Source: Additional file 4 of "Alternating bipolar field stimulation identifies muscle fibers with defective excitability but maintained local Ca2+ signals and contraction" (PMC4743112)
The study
The authors enzymatically isolate single adult muscle fibres from the flexor digitorum brevis, a foot muscle of wild-type C57BL/6N mice, culture them for 12–18 h, and study their calcium and contractile responses to electric field stimulation.

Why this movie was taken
It tests the contribution of voltage-gated sodium channels, using their blocker tetrodotoxin (TTX). The same living fibre is shown side by side: left, before TTX; right, 5 min after adding 1 µM TTX. The fibre is loaded with the calcium indicator rhod-2 (shown in green, brighter when calcium rises). Two remote platinum electrodes, about 5 mm apart, deliver a pair of pulses (1 ms, 15 V/cm) of opposite polarity, 400 ms apart; the first pulse typically comes about 100 ms after the scan starts. High-speed confocal imaging, ×10 objective, 16.7 ms per frame, about 2 s in all; clock in seconds in each panel. Scale bars 100 µm.

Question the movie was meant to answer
Where along the fibre, and when, does calcium change in response to each of the two pulses, and does this differ between the panels?

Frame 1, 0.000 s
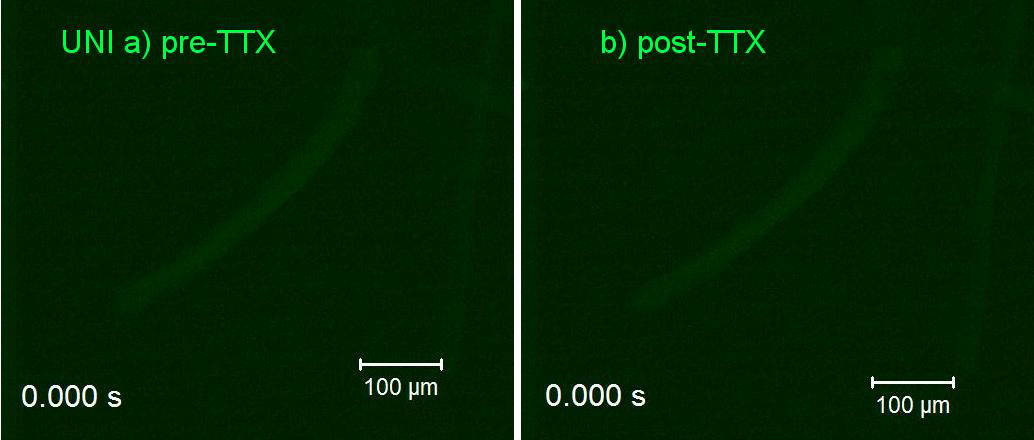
The system is a single adult muscle fibre from the mouse foot, one multinucleate cell roughly 450 µm long, freed from its nerve and tendons. In such fibres, a depolarisation opens voltage-gated sodium channels, mainly Nav1.4, and the resulting action potential sweeps along the sarcolemma and into the T-tubules. There the voltage sensor Cav1.1 opens ryanodine receptors (RyR1) in the sarcoplasmic reticulum, calcium floods the myofibrils, and SERCA pumps then return it to the store. At the metre-per-second conduction speeds known for muscle, the whole fibre would fire within a single 16.7 ms frame.

The experiment asks what remains when TTX blocks the sodium channels. An external field depolarises the membrane facing the cathode and hyperpolarises the membrane facing the anode, so without a propagating spike any release might stay local and switch ends when polarity reverses. That is a prediction, not yet something seen.

Now, before the first pulse, the fibre is at rest. Rhod-2 is dim and nearly even from end to end in both panels, with no local hot spot, consistent with low cytosolic calcium and a closed store. The fibre has a similar curved, relaxed shape after TTX, so the toxin has not visibly disturbed resting calcium or caused contracture.

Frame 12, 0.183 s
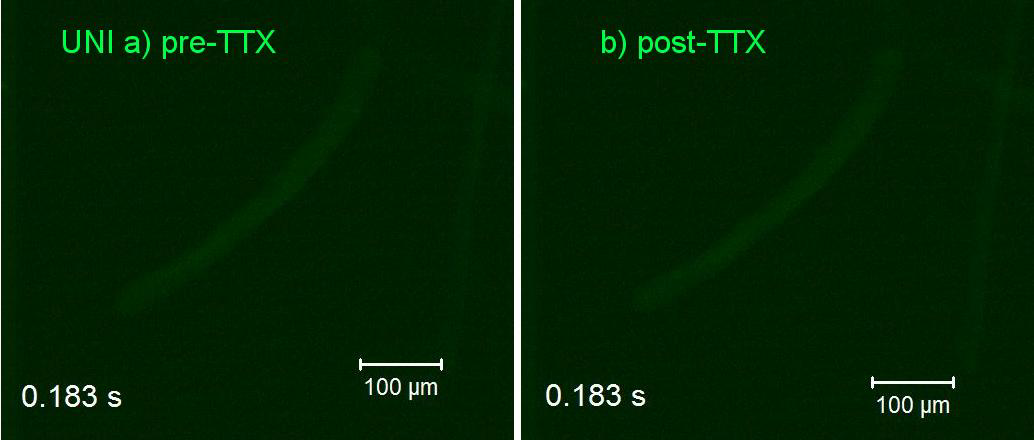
The fibre is still at rest, with its calcium store closed, in both conditions. From 0 to 0.183 s rhod-2 stays dim from end to end, and the slight unevenness along the fibre comes and goes between neighbouring frames without building at either end. The fibre also neither shortens nor straightens, so there is no sign that calcium has reached troponin in amounts that would engage the myofilaments.

The first pulse was expected near 0.1 s, but the untreated fibre has not responded either. Most likely the pulse has not yet arrived, since an action potential should release calcium within milliseconds and the rhod-2 signal usually outlasts several 16.7 ms frames. A failed stimulus in both runs is possible but less likely. The silence after TTX therefore cannot yet be credited to sodium-channel block. What this stretch does provide is a stable baseline, with no spontaneous release visible in either condition.

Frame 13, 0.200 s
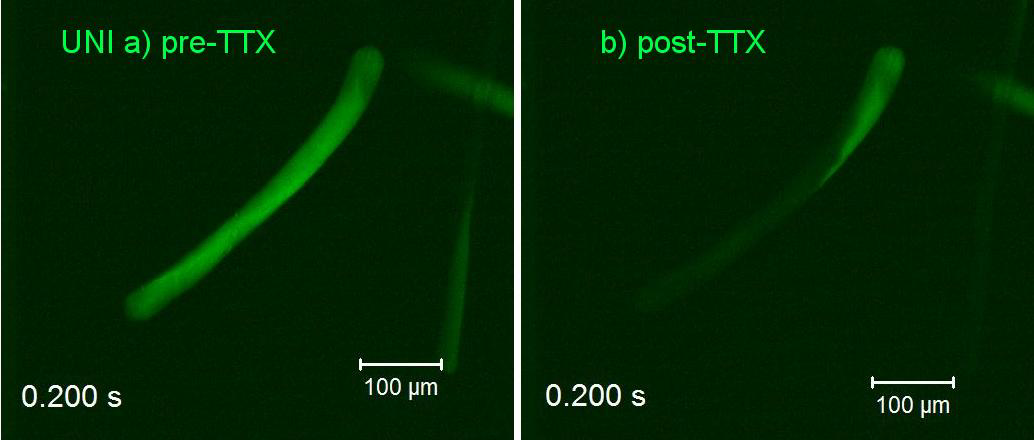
The first pulse has now arrived, and sodium-channel block changes how far excitation reaches. Before TTX, the fibre releases calcium along its whole length: rhod-2 brightens from end to end within one 16.7 ms frame, as expected for a propagating action potential too fast to resolve here. Its lower end also draws in slightly, so contraction is probably beginning.

After TTX, the same pulse raises calcium strongly only in the upper 40–45% of the fibre, tapering toward the middle along the outer edge of its curve, while the rest stays near rest. At the responding tip the rise is about nine-tenths of that before TTX, so the T-tubule and RyR1 release machinery there works almost normally; what is lost is spread. Probably the field itself depolarises the membrane facing the cathode enough to activate Cav1.1 there, without a spike.

Partial release is not unique to TTX, however. Before TTX, the near-vertical neighbouring fibre already releases calcium only in its lower part, while after TTX only its upper end brightens, faintly. Some fibres in this dish may thus lack a propagating spike from the start, and the field may meet that fibre differently in the two recordings. The cathode's side is inferred; the reversed pulse will test it.

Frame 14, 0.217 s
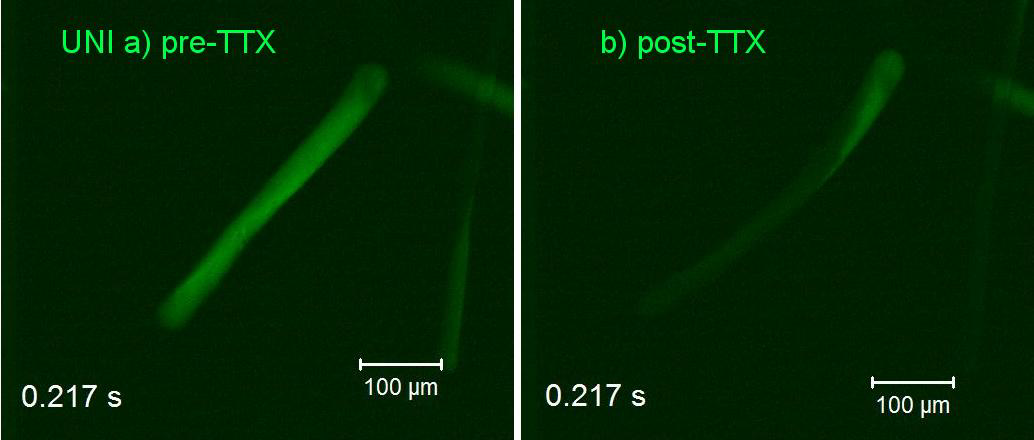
Before TTX, the fibre now turns its calcium signal into force along its whole length. Both ends pull inward and the curved cell straightens; it shortens about 8% along its own length within one 16.7 ms frame, bringing the tips about 7% closer because straightening partly offsets the approach. Rhod-2 is already dimming from end to end as the shortening develops. Calcium has probably bound troponin C and recruited cross-bridges, while release has ended and buffers such as parvalbumin, along with SERCA, lower free calcium; some dimming could come from the fibre moving relative to the focal plane.

After TTX, calcium stays confined to the upper part and fades in place, without advancing into the dim half. This argues against a slow wave or regenerative spread of release. The tips keep their separation, but the fibre's curve flattens by about a fifth and its silent half swings slightly outward. Sarcomeres along the activated outer edge are probably contracting and bending the cell in the same sense as before TTX, without shortening the whole of it appreciably.

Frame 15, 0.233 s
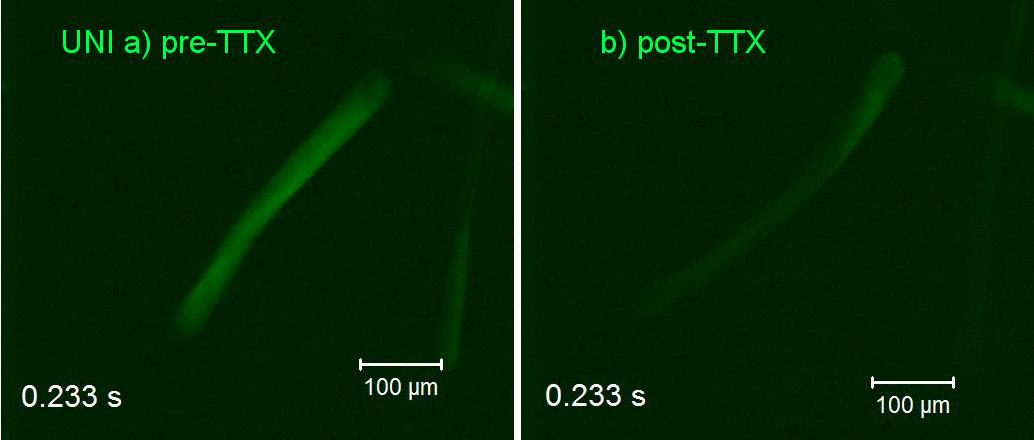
Before TTX, the fibre is still shortening while its calcium falls, so force lags the trigger. Rhod-2 dims along the whole length, yet the cell shortens by a further 3%, to about 13% below its resting length. The shortening is slower than in the previous interval, suggesting the twitch is nearing its peak. Cross-bridges probably keep cycling because the thin filaments stay activated for a time after free calcium drops, as known for muscle twitches. The cell has gone from nearly straight to slightly bowed, opposite to its resting curve. Rhod-2 is also weighted more toward the former outer edge than at rest, the edge along which release tapered after TTX. Uneven activation across the width may therefore bend the cell, although movement through focus, drag and adhesion to the dish cannot be excluded.

After TTX, calcium decays where it was released, and the sharp bright edge softens into a weaker glow still confined to the upper part. Local SERCA uptake and buffering, with some diffusion across the fibre's width, would explain this. The other half remains near rest, again showing no delayed spread of excitation. The slight flattening of the curve holds, so the local contraction has not yet relaxed.

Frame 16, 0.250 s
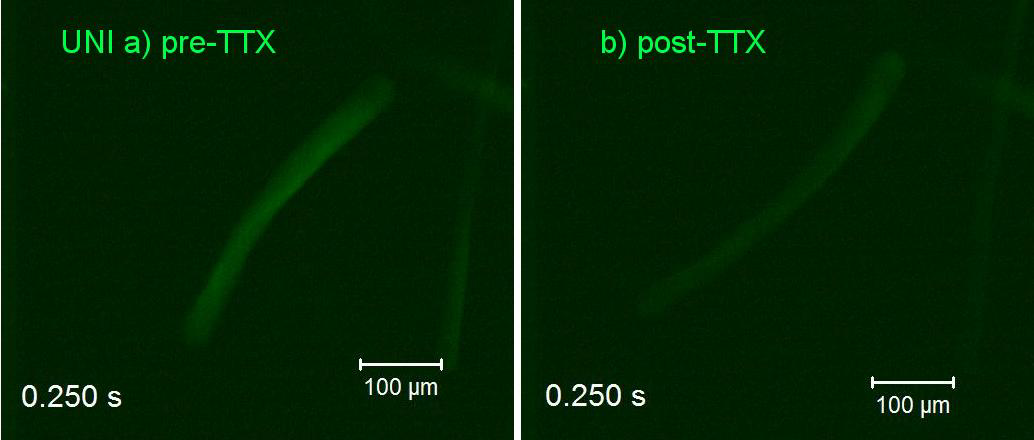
Before TTX, the fibre has just passed its shortest length while calcium clearance continues. Rhod-2 dims from end to end but stays about three times its resting level. The cell, shortest in the previous frame, is now about 2% longer along its own length, and the tips have stopped approaching and are about 1% farther apart. The bow nevertheless deepens in the reversed direction, so shape change outlasts net shortening. Fewer cross-bridges probably hold force as calcium leaves troponin C, letting sarcomeres begin to re-extend while one edge still relaxes more slowly than the other, or while drag carries the bend further.

After TTX, the locally released calcium is almost gone: the responding end keeps about 14% of its peak rise, against about 26% at the same end before TTX, and the dim half never brightened in turn. The smaller fraction left is not explained by a weaker local release, since the initial rises at that end were nearly equal. Calcium probably also diffuses into neighbouring inactive cytoplasm, with its free buffers and pumps, though less movement through focus could contribute. The slight flattening of the curve persists.

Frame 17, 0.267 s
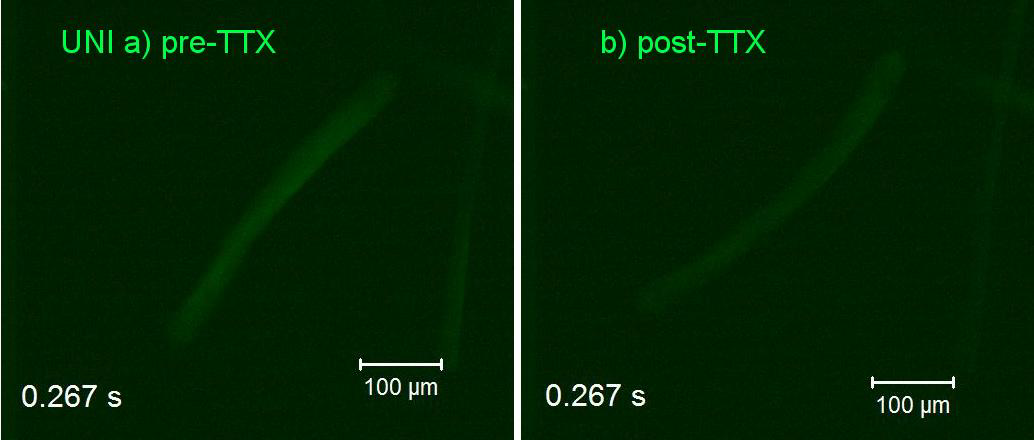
Before TTX, the fibre is relaxing quickly. It lengthens about 5% along its own length and its tips separate by about as much, mostly because the lower end swings outward, while the reversed bow flattens only partly. Most of this gain is therefore sarcomere lengthening rather than unbending. Rhod-2 dims further along the whole length but is still about twice its resting level. Calcium is probably leaving troponin C as SERCA and parvalbumin take it up, so fewer cross-bridges hold force. With no tendon or opposing muscle to pull it out, the cell probably re-extends by elastic recoil of compressed sarcomeres, including titin, and of any attachment to the dish. Shortening peaked about 33 ms after the first visible calcium rise and is now clearly reversing, in keeping with a fast twitch.

After TTX, the responding end keeps only about a tenth of its calcium rise, still strongest toward the outer edge, while the silent half stays near rest without any delayed release. The curve remains slightly flatter than at rest, so the local contraction has outlasted most of its calcium signal, as the twitch did before TTX.

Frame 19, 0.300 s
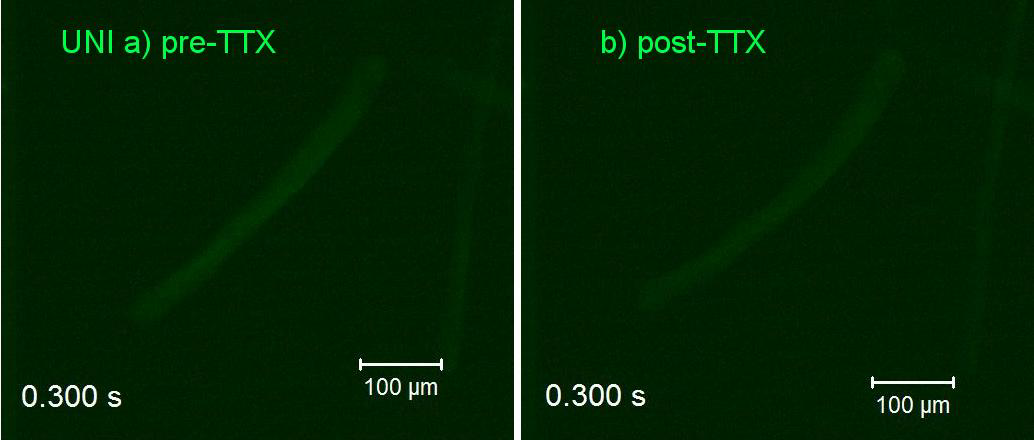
Before TTX, the fibre is still relaxing and has recovered about three-quarters of its lost length. Over these 33 ms it lengthens about 4% along its own length. The tips first separate by about 3% as the reversed bow straightens; over the next 16.7 ms the cell curves back in its resting direction, and tip separation nearly levels off although the cell itself keeps lengthening. It remains about 3% short and less curved than at rest. Cross-bridges are probably detaching as troponin C loses calcium, letting titin and other elastic elements recoil. The return toward the original curve suggests that the cell keeps a shape set by its structure or by attachment to the dish, although the frames do not show which.

Rhod-2 falls to about 40% above rest along the whole untreated fibre, only some 5% of the peak rise, consistent with continuing SERCA uptake and buffering.

After TTX, only a few per cent of the local calcium rise remains at the responding end, and the silent half is unchanged. The flattened curve deepens most of the way back toward its resting form, so the small local contraction is probably relaxing too.

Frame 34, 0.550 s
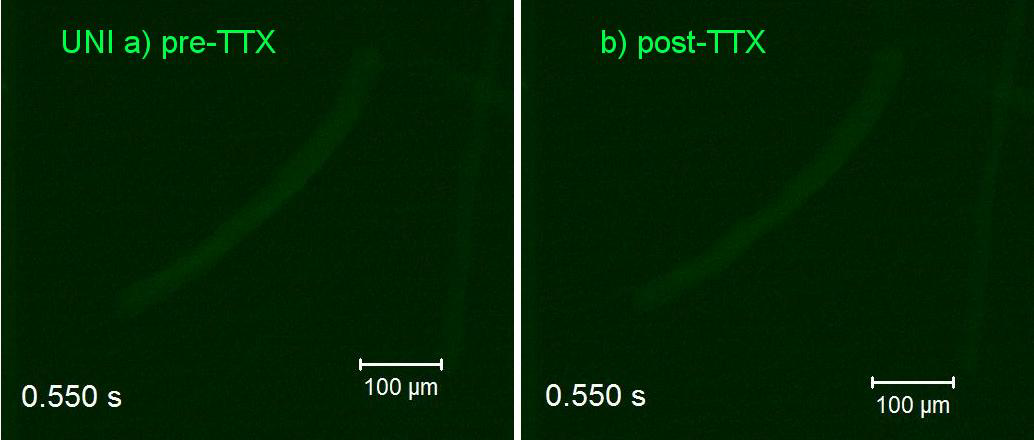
Before TTX, the fibre completes the slow tail of its recovery. It regains its last 3% or so of length, mostly within the first 100 ms, while its body creeps back into a deeper resting curve; the tips separate by only about 2% because bending offsets part of the lengthening. This slow phase is probably viscoelastic recoil of the fibre and its attachments, though a few lingering cross-bridges cannot be excluded. Rhod-2 fades from end to end and then nearly levels off, slightly above where it began: averaged over several frames it is about 13% above the first baseline, or less than 2% of the peak rise. SERCA has thus cleared almost all the released calcium. The remainder may reflect calcium being unloaded slowly from parvalbumin, or dye in mitochondria, since rhod-2 is also used to report matrix calcium in these fibres (PMC9297197).

After TTX, the shape has settled to rest and no late release appears in either half. A similarly small excess is left only at the end that responded, whereas the middle and the silent end are at baseline, so this trace follows local release.

The second pulse is not yet visible. Since the first response appeared at 0.200 s, a 400 ms spacing predicts it near 0.6 s.

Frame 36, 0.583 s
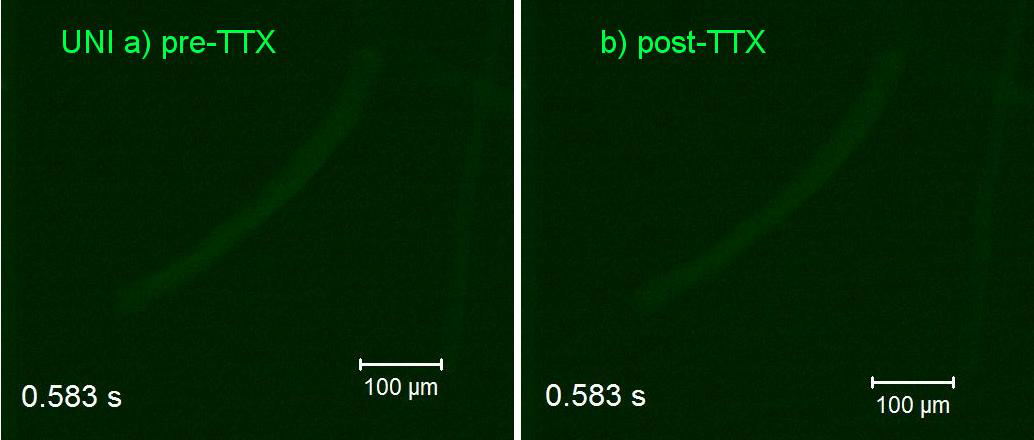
The fibre is at rest in both conditions, and the second pulse has not yet produced a response. Rhod-2 stays dim from end to end, with only the slight unevenness that flickers between neighbouring frames, and neither the tips nor the curve shifts appreciably. The slow recovery of the untreated fibre has therefore effectively ended.

This quiet stretch matters for reading the reversed pulse. After TTX, the end that responded first is no brighter than the silent end; only relative to its own starting level does it keep an excess, about 2–3% of its peak rise. A strong new regional pattern could not simply be calcium left over from the first release. By now, nearly 400 ms after that release, the untreated fibre's sodium channels have probably recovered from inactivation, and SERCA has probably refilled much of the store. Some calcium may still sit on parvalbumin, which unloads slowly in fast muscle and might account for the small rhod-2 excess that remains.

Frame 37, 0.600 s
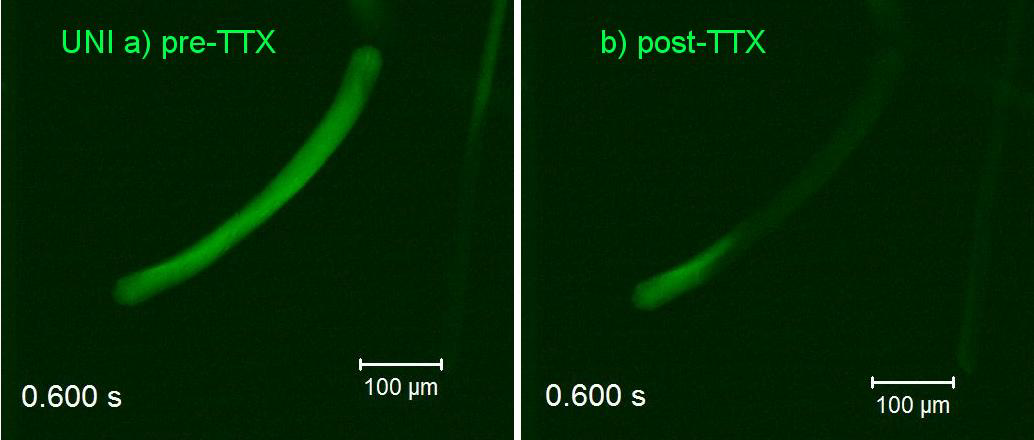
The reversed pulse has arrived, and after TTX the fibre now releases calcium at its opposite end. Rhod-2 rises in roughly the lower third, tapering toward the middle along the inner edge of the curve, whereas the first release ran along the outer edge; the end that responded first stays near rest. Because the silent end can respond, a lack of working Cav1.1, RyR1 or stored calcium there cannot explain the first pattern. Release follows field polarity, as expected if the membrane facing the cathode is depolarised directly and TTX prevents a spike from carrying that change onward. The electrodes are out of view, so the cathode's side remains inferred.

Before TTX, the fibre again releases calcium from end to end within one 16.7 ms frame despite the reversed polarity, and the rise is nearly as large as the first. Its sodium channels and store have therefore recovered enough for a second full-length response. Its lower tip shifts slightly inward, so contraction is probably beginning.

The near-vertical neighbour switches ends too, even without TTX: its upper part now responds instead of its lower part. Local, alternating release thus needs no toxin. After TTX it brightens faintly at its lower tip, the reverse order, so the field's angle to that fibre, or the fibre's state, may have changed between recordings.

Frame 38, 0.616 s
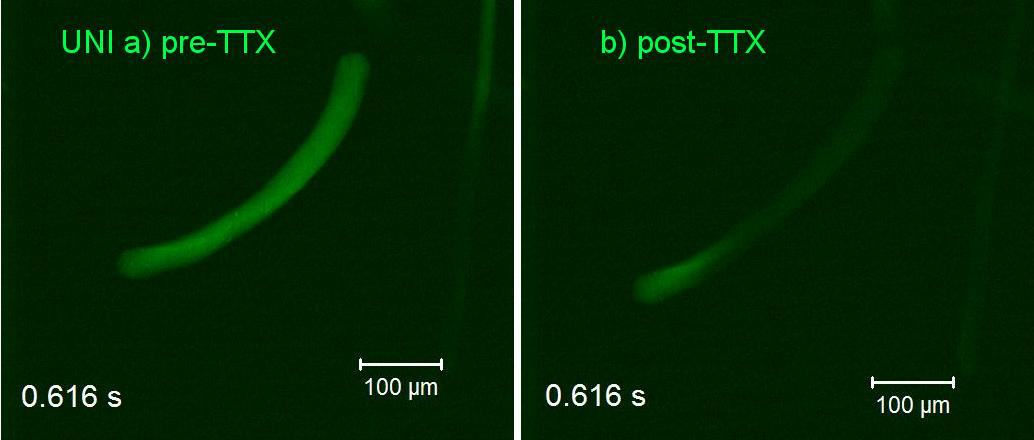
Before TTX, the fibre converts its second full-length calcium release into a twitch. Rhod-2 is already dimming from end to end while both ends pull inward. The cell shortens about 8% along its own length in 16.7 ms, as much as in the first twitch, so the tubules, store and myofilaments have recovered enough to work again. This time the resting curve deepens instead of straightening, and the added bend brings the tips about 11% closer. A fixed asymmetry or attachment alone therefore does not readily explain the first twitch's reversed bow. Perhaps polarity alters activation across the fibre's width, since after TTX the two releases also ran along opposite edges, but slack and drag are alternatives.

After TTX, calcium fades and blurs within the lower end without advancing toward the silent end, again arguing against regenerative spread. That lower end now swings slightly upward, toward the edge where release tapered, and the tips come only 1–2% closer. Sarcomeres there are probably contracting locally, so the restricted release can produce some force, though not a whole-cell twitch.

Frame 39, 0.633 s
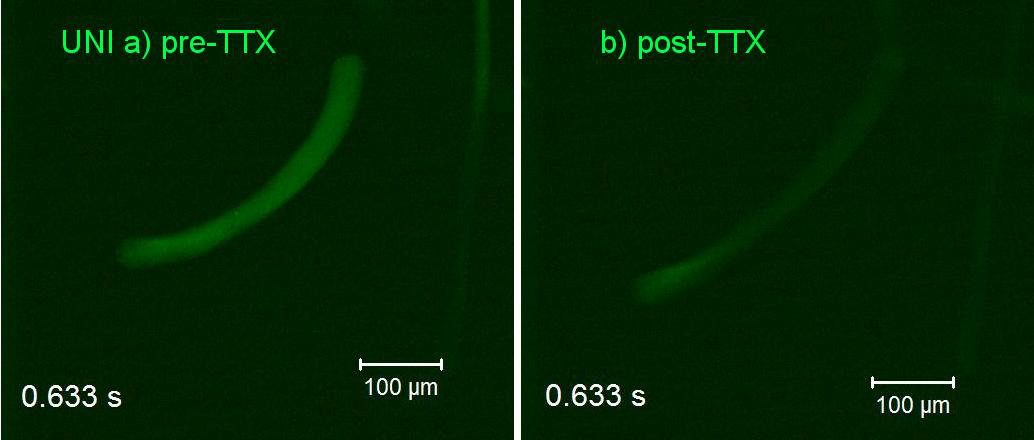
Before TTX, the fibre is still shortening, but more slowly, while its calcium falls from end to end. The tips come about 4% closer, compared with about 11% in the previous interval, so this twitch follows the first one's time course and is probably nearing its peak. Cross-bridges probably remain active behind the falling rhod-2 signal, as before. The lower end swings upward and the resting curve deepens further, so about half of this approach is bending. The two twitches thus bow the same cell in opposite directions. This fits activation favouring a different edge when polarity reverses: rhod-2 was weighted toward the outer edge in the first twitch, and in the upper half it now leans slightly toward the inner edge compared with rest. The difference is small, and bending through the focal plane could add to it.

After TTX, the lower end's calcium declines in place, leaving a weak glow strongest along the edge where release was greatest. The other end stays near rest, again without delayed spread. The tips barely move, so the small local contraction has stopped developing and has not visibly relaxed.

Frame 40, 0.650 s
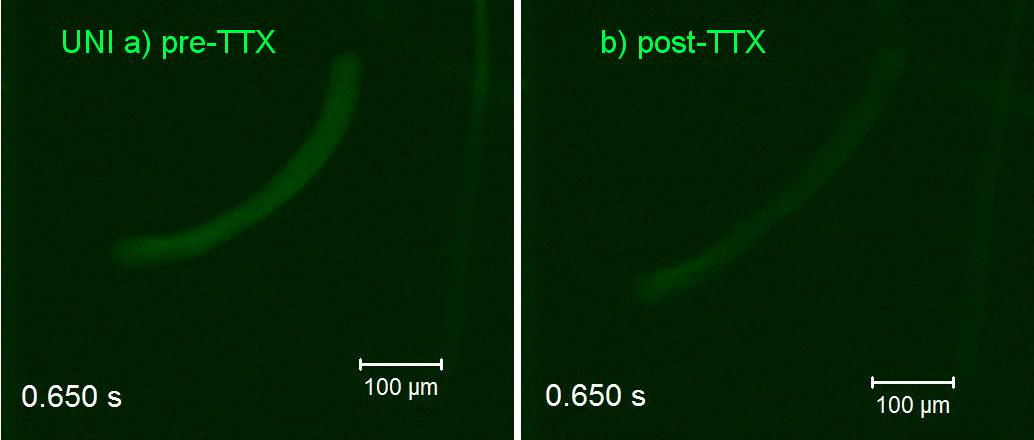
Before TTX, the fibre has just passed the peak of its second twitch and is starting to re-extend. The lower end slides outward slightly, leaving tip separation about 1% greater, while the body deepens its curve a little. Because the bend is not flattening, this gain is not mere unbending: along its own length the cell is about 2% longer than in the previous frame, so some sarcomeres are probably already lengthening, although the change is close to what these frames can resolve. Rhod-2 drops clearly from end to end but remains above rest. SERCA uptake and parvalbumin binding probably keep lowering free calcium, so calcium leaves troponin C and cross-bridge force falls. The shortest length came about 33 ms after the calcium rise, as in the first twitch.

After TTX, the lower end's calcium has nearly cleared, leaving a local excess of about 15% of its peak rise, and the rest of the fibre stays near rest. The tips hold their separation, so relaxation of the small local contraction is not yet evident.

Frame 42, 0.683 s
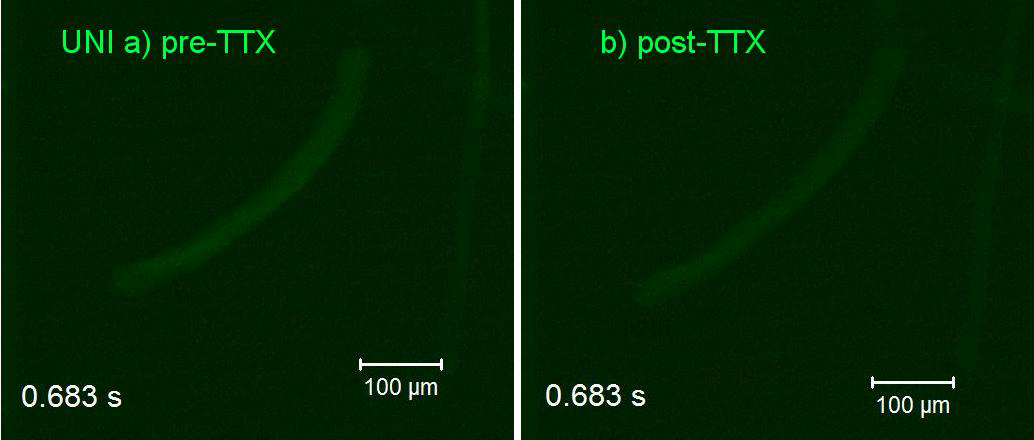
Before TTX, the fibre is now relaxing rapidly from its second twitch, which supports the earlier reading that re-extension had begun by 0.650 s. Both tips move outward, mostly the lower one, and their separation grows by about 11% in 33 ms at a steady rate. The deepened curve also opens toward its resting form. The cell lengthens about 6–7% along its own length, so roughly two-thirds of the gain is probably sarcomere lengthening and the rest unbending. It is still about 4% short of its resting length. Cross-bridges are probably detaching as troponin C loses calcium, while elastic recoil restores length. Rhod-2 falls from end to end but stays above rest, so mechanical recovery is well advanced, though incomplete, before calcium has fully cleared, as after the first pulse.

After TTX, calcium in the lower end has faded almost to the level of the silent end. That end settles slightly back down, suggesting its small local contraction is relaxing, though the shift is near the limit of what can be resolved. No late release appears elsewhere.

